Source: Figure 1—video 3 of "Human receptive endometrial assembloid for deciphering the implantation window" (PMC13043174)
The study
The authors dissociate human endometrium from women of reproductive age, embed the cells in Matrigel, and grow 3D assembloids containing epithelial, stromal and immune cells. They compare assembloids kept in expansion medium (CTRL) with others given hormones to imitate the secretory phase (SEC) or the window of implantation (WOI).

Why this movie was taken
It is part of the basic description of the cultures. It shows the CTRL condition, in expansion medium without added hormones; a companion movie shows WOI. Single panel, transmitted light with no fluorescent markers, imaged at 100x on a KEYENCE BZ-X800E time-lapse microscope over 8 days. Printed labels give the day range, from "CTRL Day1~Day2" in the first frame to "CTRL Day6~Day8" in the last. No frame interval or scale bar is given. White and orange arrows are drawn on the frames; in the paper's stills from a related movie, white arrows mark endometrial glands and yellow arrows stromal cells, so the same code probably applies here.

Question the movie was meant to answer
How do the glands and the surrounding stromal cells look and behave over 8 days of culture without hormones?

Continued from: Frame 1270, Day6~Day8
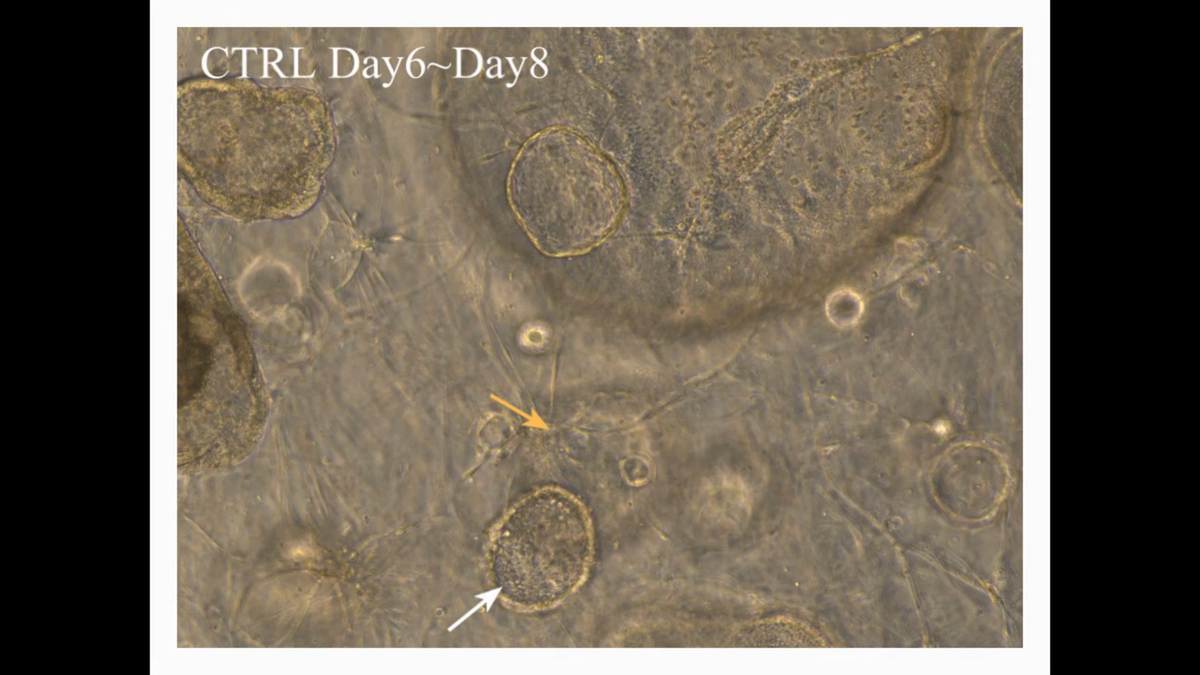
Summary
Endometrial epithelium forms closed glands that can enlarge by adding wall cells and secreting fluid into the lumen, while stromal cells spread through the surrounding matrix and grip it. Without added hormones, both compartments were established when filming began. Through Day1~Day2 glands enlarged steadily but unequally, and this slowed during Day3~Day5. The white-arrow gland grew about 1.6 times in diameter, and the lower gland more than doubled in width. The big cyst swelled through Day 2, then nearly stalled midway through Day3~Day5. The chain-end gland kept growing into Day6~Day8, reaching about two and a half times its starting diameter before narrowing. Fluid secretion with wall growth is the likeliest cause, though neither was measured.

During Day6~Day8 the pattern split. The upper left-margin gland first advanced, then shrank, thickened and became scalloped; the white-arrow gland narrowed and turned granular, and late on the big cyst eased inward. Meanwhile the lower gland advanced its wall, and the gland overlapping the cyst grew, then held its size. Stromal clusters kept their arrangement, with long strands toward the big cyst late on, but the cluster beside the shrinking left-margin gland was drawn a short way toward it. This fits a stroma that stays anchored in a matrix the glands deform.

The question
The movie answers this partly. The glands look like closed, mostly rounded cysts of very different sizes. They expand from Day1~Day2 through Day3~Day5, then behave individually; the first and last Day6~Day8 frames shown best reveal shrinkage and folding beside glands that hold their size. The stromal cells look like spindles, strands and radiating clusters, clearest in the Day1~Day2 and Day3~Day5 frames, and the clusters persist without traceable migration of cells. Changes in focus, lighting and field, with unrecorded gaps, leave stromal number and fine process movement unresolved. Without markers, cell identity, division, secretion and death cannot be assigned. Hormone effects need the WOI movie; there too one gland shrinks and becomes lobed while neighbours enlarge, so deflation is not peculiar to hormone-free culture.

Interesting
1. Neighbouring glands deflate asynchronously late on. Leak, fluid reabsorption, wall contraction or declining health could explain it; in pancreatic organoids, opening the epithelial barrier collapses the lumen (PMC12807866). The shrinkage is well supported, the cause unknown. Tracer dye permeability, forskolin or CFTR inhibition, myosin inhibition and a death stain would separate these.

2. Glands and stroma exchange displacement through the matrix. A bright body beside the big cyst moved outward with its wall as it expanded and back as it shrank, and the stromal cluster beside the left-margin gland followed its retreating edge about a third as far while a distant cluster hardly moved. I am confident of the local displacement, less so of whether stroma also pulls. Embedded beads, vimentin and collagen labelling, and laser cutting of strands would test it.

3. The small sphere over the hazy gland has an off-centre cavity and a thick cap of cells that moves around its rim from Day3~Day5 to the end. Whole-sphere rotation, known in developing mammary acini (PMC4686989), is the likeliest reading; confidence is moderate because only one plane is seen. Confocal imaging with nuclear, membrane and apical markers would decide, and laminin or integrin blocking would test how the sphere grips the matrix.

